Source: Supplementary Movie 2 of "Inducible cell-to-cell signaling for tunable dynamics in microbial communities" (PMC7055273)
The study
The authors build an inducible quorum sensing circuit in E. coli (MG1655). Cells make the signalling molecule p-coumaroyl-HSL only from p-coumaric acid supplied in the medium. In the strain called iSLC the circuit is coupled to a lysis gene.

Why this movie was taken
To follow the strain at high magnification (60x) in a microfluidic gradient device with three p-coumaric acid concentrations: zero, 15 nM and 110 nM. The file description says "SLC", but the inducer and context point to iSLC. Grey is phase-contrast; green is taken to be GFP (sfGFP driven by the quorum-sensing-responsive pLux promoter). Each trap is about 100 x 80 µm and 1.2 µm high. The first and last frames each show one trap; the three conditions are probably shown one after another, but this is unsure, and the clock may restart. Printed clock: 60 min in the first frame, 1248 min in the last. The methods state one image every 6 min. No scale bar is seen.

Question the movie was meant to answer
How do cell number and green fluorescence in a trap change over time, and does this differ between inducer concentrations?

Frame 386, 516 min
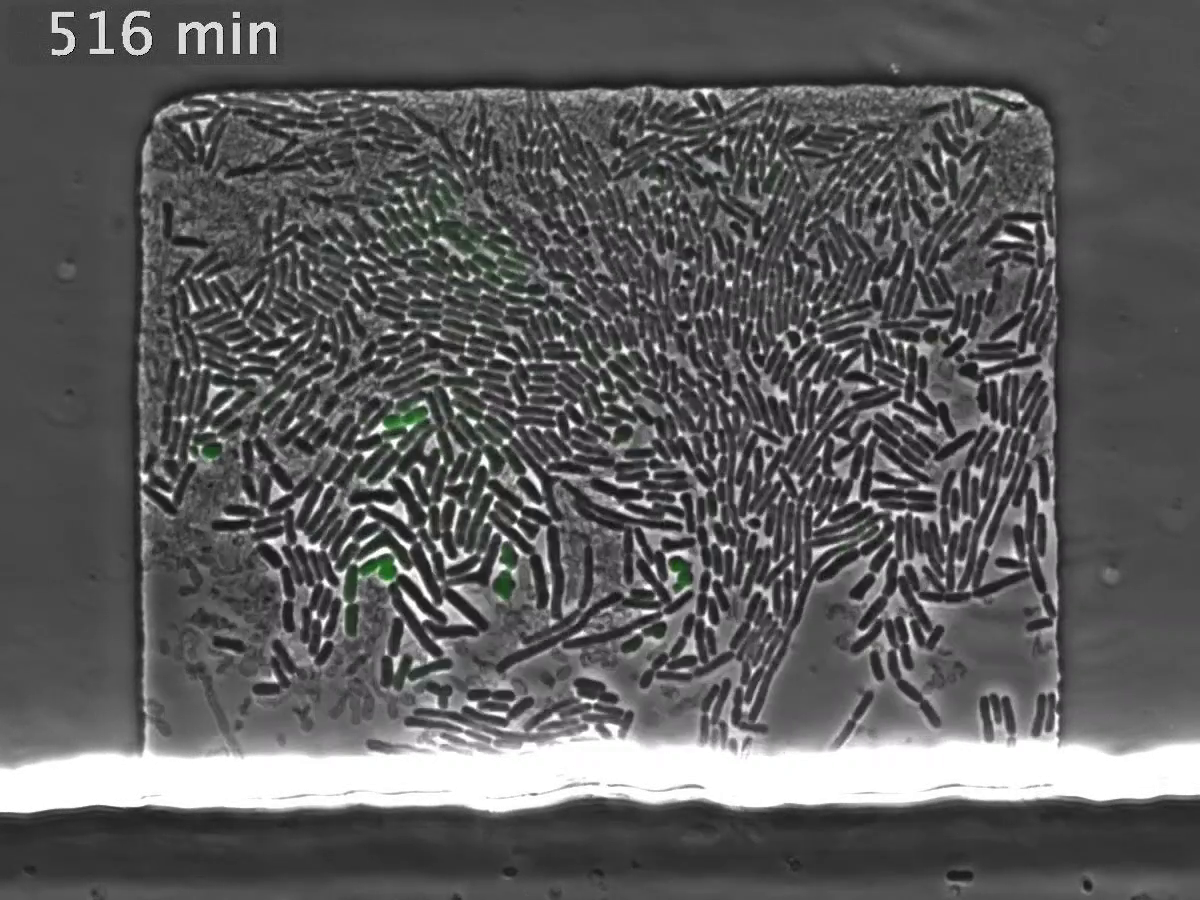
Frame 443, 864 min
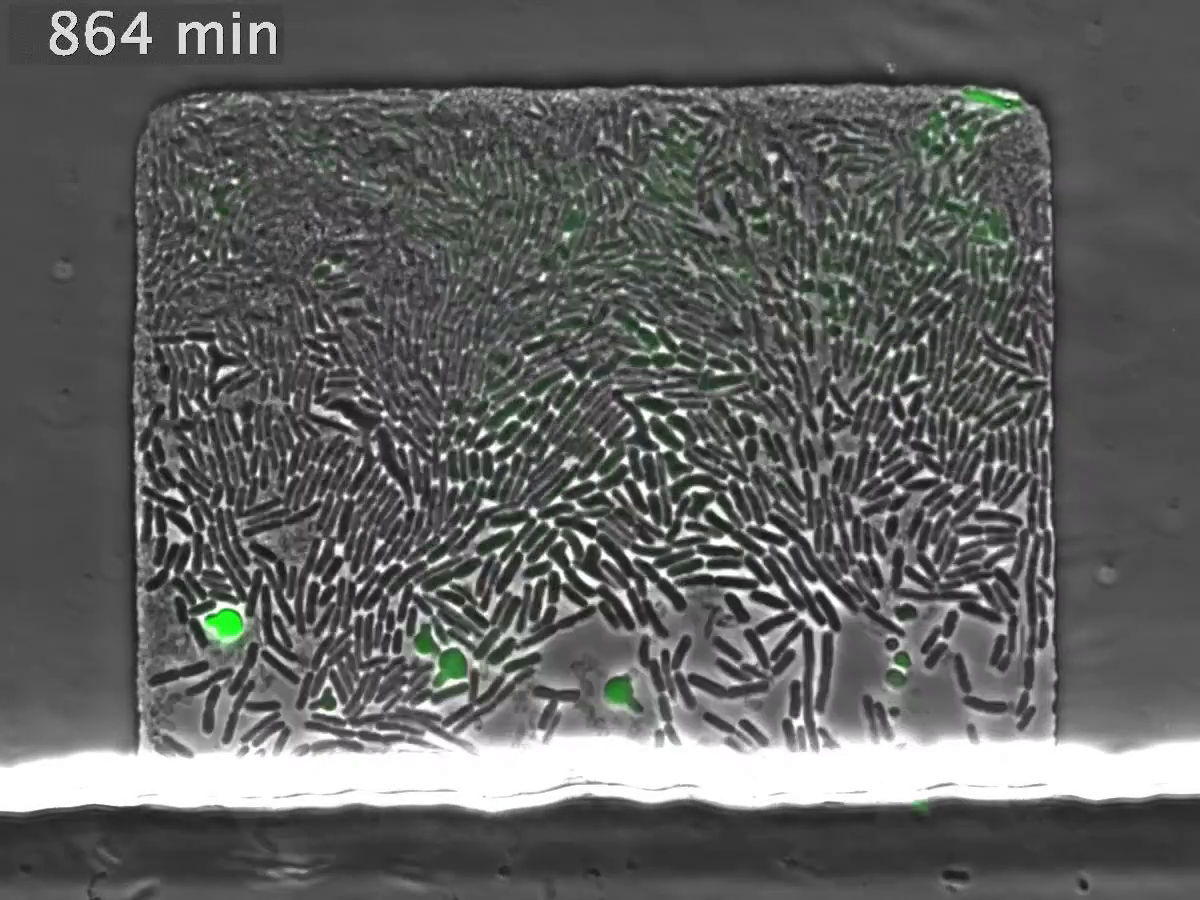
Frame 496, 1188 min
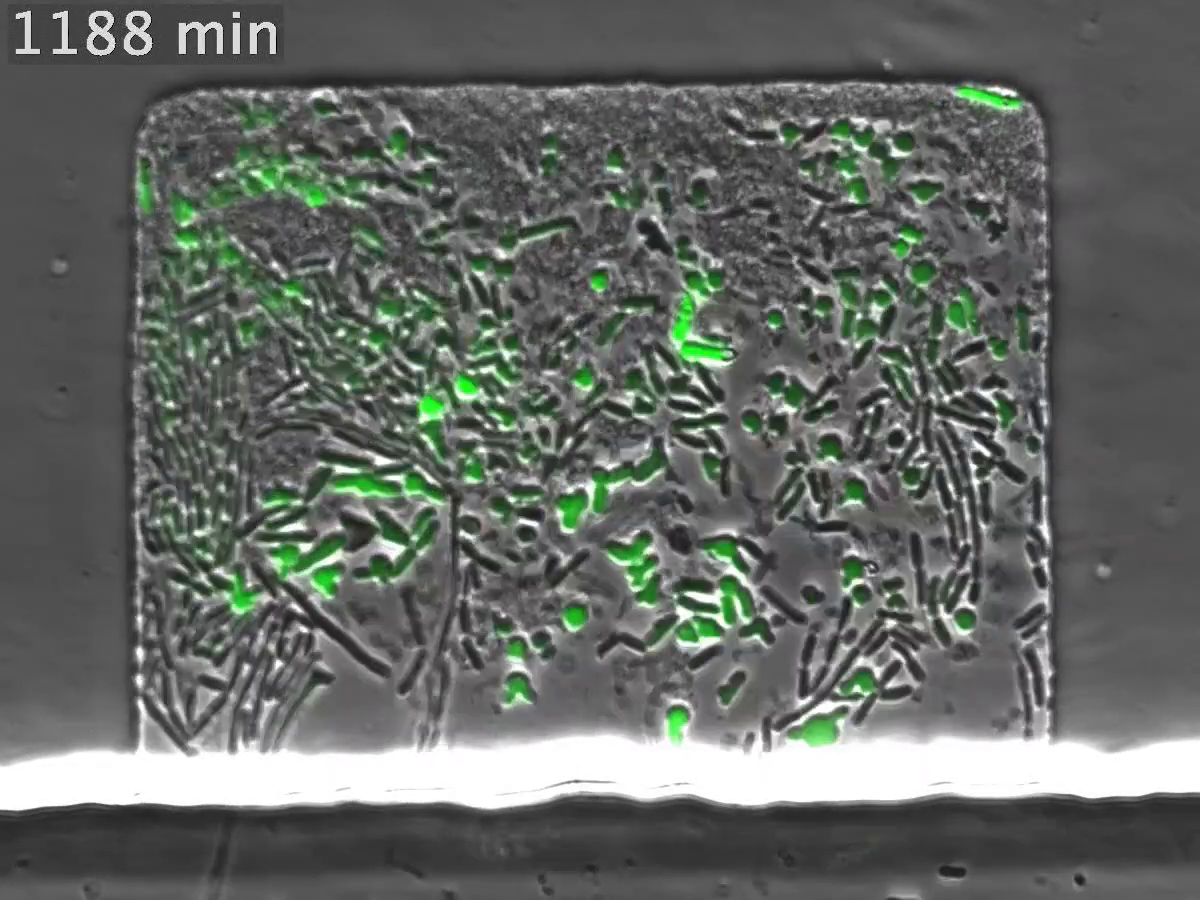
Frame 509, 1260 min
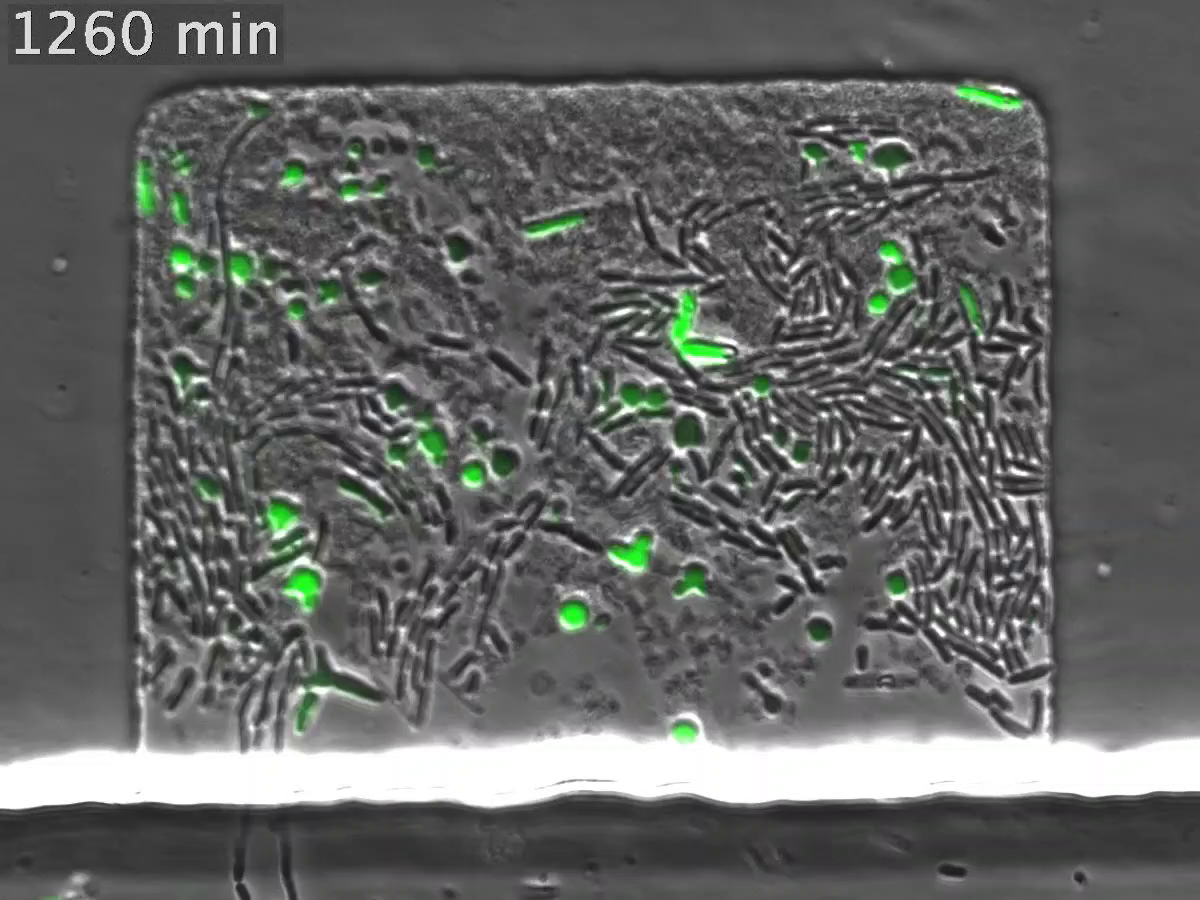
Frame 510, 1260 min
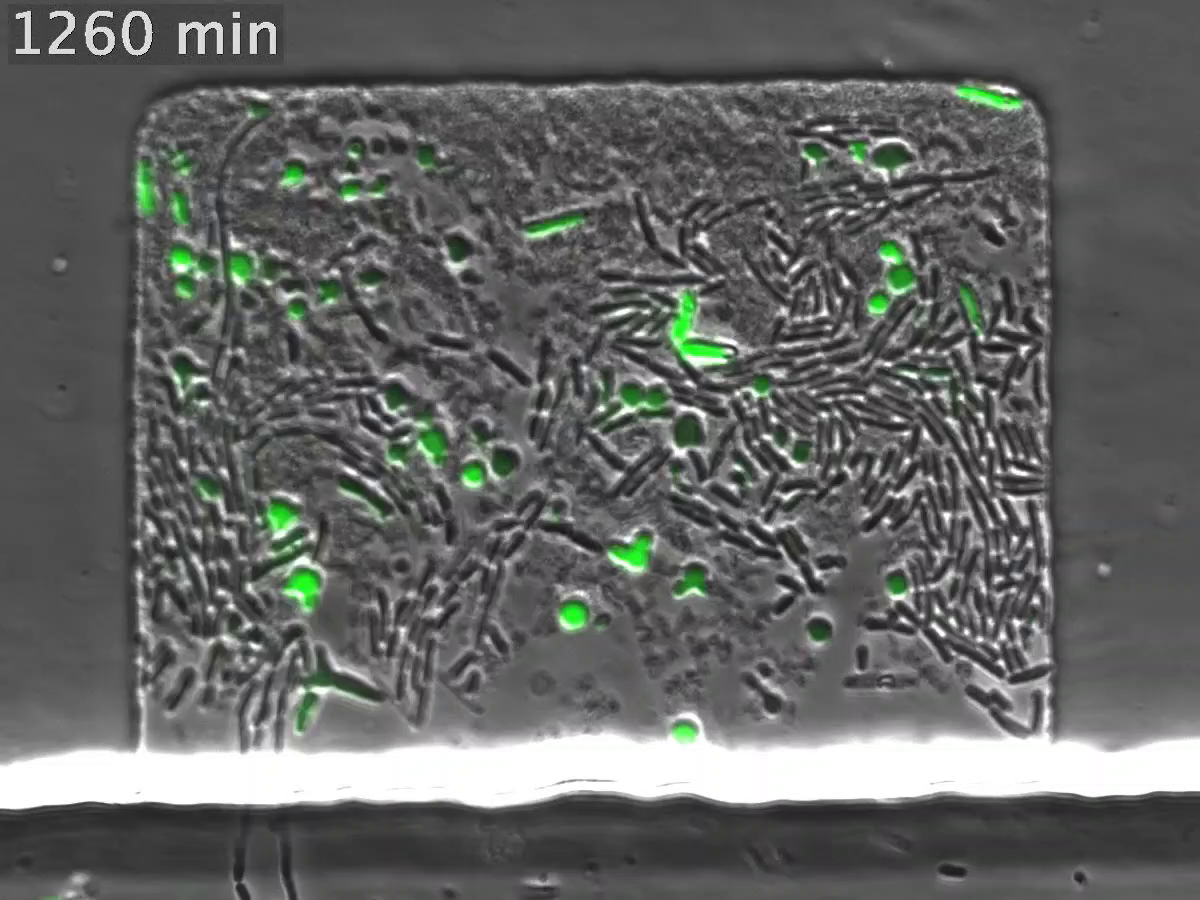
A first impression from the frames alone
Sharp borders between broad GFP-bearing rods and slender dim rods suggest a heritable cell state. Seen: around 1068-1140 min a compact bundle of broader, GFP-bearing rods lies directly against slender, dim rods, and a similar central patch recurs from about 756 min. Domains also fire out of phase: the first-regrown side survives the second lysis. Known: small acyl-homoserine lactones diffuse across a trap of this size in far less time than these patterns last, so signal should be fairly smooth. Inference: the borders probably reflect inherited differences such as plasmid copy number, receptor level, growth rate or lineage history. Local nutrients could set width, but should not give an abrupt border at equal distance from the channel.

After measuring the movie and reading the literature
Bright broad bacteria beside dim slender ones
In one trap of engineered bacteria meant to switch on and burst together, patches of wide, glowing cells lie directly against narrow, dark cells at the same distance from the food channel, which a smooth shared signal alone would not produce; whether the difference is inherited could not be tested.

The central test is missing: whether the difference is inherited needs tracked lineages, and these packed cells cannot be followed at 12-minute steps; two flow methods disagreed. What follows concerns one trap at 15 nM inducer, with one trap without inducer for comparison.

The border itself is real. Cells in this population share a diffusible signal and should switch on together, yet a bundle of broad green rods lies against slender dim rods at the same distance from the channel. At frames 477, 481, 485 and 489, 30/40, 32/44, 31/33 and 34/38 bundle objects are green, against 2/51, 0/50, 7/40 and 0/43 in the adjoining column. Median width is about 0.9-1.0 um against 0.65-0.75 um, a weaker separation than GFP. The edge is about one cell wide in one of three profiled frames and 4-7 um wide in the others. Contrast is absent in the fixed windows at 469 and fades by 497 as the column brightens. The earlier central patch is softer.

Bright-dim-bright at one depth is hard to draw with a smooth signal or nutrient gradient, because small molecules cross such distances in about a second. Cells or their packing must differ. By eye the bundle grows from a small broad green cluster while slender files pass round it. End-to-end neighbours, often kin, resemble each other in GFP more than side-by-side neighbours at equal spacing, with intervals excluding zero in four of five frames; the uninduced trap shows no clear difference in two of two. The left-wall region that changed from green to dim appears to have been refilled by dim rods. These favour short-term family memory but do not prove it: files align with flow, and the bundle barely moves.

Width may have a separate cause. It tracks GFP at 15 nM (rho up to 0.40) but not at 0 nM, where swollen cells carry little GFP. Crowding or flow could broaden cells; under induction the lysis protein may too. Neither was tested.

The other movies are too coarse for width. The paper gives synchronized oscillations and trap averages in Fig. 2 and Supplementary Fig. 4, with no mention of domains in what I read. Its plasmid maps allow feedback and copy-number effects. The nearest paper I opened models quorum memory without space or single-cell variation. I call this a new case of a known kind: border confirmed, cause open.

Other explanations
(a) Local crowding, mechanics or flow (about 0.3): slender cells are packed in aligned files and broad ones loose in pockets. For: at 0 nM swollen patches with little GFP form in the centre front (GFP -0.8 to -1.1, width p90 1.2 um, frames 247-251), so breadth can arise without GFP and in a similar place. Against: slender cells at the left-wall front are dim (0-2 of 44-61, frames 477-489); does not itself explain GFP.
(b) Growth-rate dilution or metabolic state (pLux depends on CAP-cAMP, Supplementary Fig. 2) (overlaps with the leading view): many cells near frame 463 are green and slender files then fade; but bundle GFP rises, so residue alone fails. Growth rate not measured.
(c) Smooth signal or nutrient gradient alone (<0.05): contradicted by bright-dim-bright.
(d) Plasmid loss or escape mutants (about 0.1): slender column and left wall brighten by 497 (9.9 and 7.4) and many slender cells lyse by 501, so most keep the circuit; not excluded.
(e) Imaging artefact (<0.05): neighbours share field and focus; display clipping may exaggerate the contrast.

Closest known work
Nearest paper opened: PMC11257393 (Phenotypic memory in quorum sensing, 2024; passages). Same: carried-over receptor and synthase give memory lasting several generations and alter reactivation. Differs: theory, population-level, states that single-cell heterogeneity was not considered; no space, lysis or cell width. Left as new: the measured spatial border, and width-GFP coupling under induction, in one lysis-circuit trap.
Not opened (abstract openings only): PMC2912849 (minimal bacterial suicide circuits), oscillations without needing quorum genes; from memory it invokes plasmid amplification, which would favour copy number. PMC11246452 (LasR in a mother machine), single-cell heterogeneity and slow decay. PMC2887461 (colony model), multistability and clustering. PMC3261908 (promoter logic), feedback bistability. PMC12456302 (Microcolony-seq), inherited states in microcolonies.

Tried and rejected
Dense optical flow (warped correlation 0.66-0.73 from raw 0.05-0.18) disagreed with block matching (median 0.29-0.32); both dropped, so no tracked lineages. Windows before frame 471 mix bundle and column cells and are not used for the border. My earlier reading of the left wall as possible switching was weakened by a check, which looks like replacement. The a check kinship proxy lacked intervals and a 0 nM control; a check replaces it, with slightly different values from random tie-breaking and binning. The 0 nM gap>30 variant had too few pairs (9 and 18) to use. Checks returned no output; a check reuses tables saved by a check. Survival of the first-regrown side was not tested.

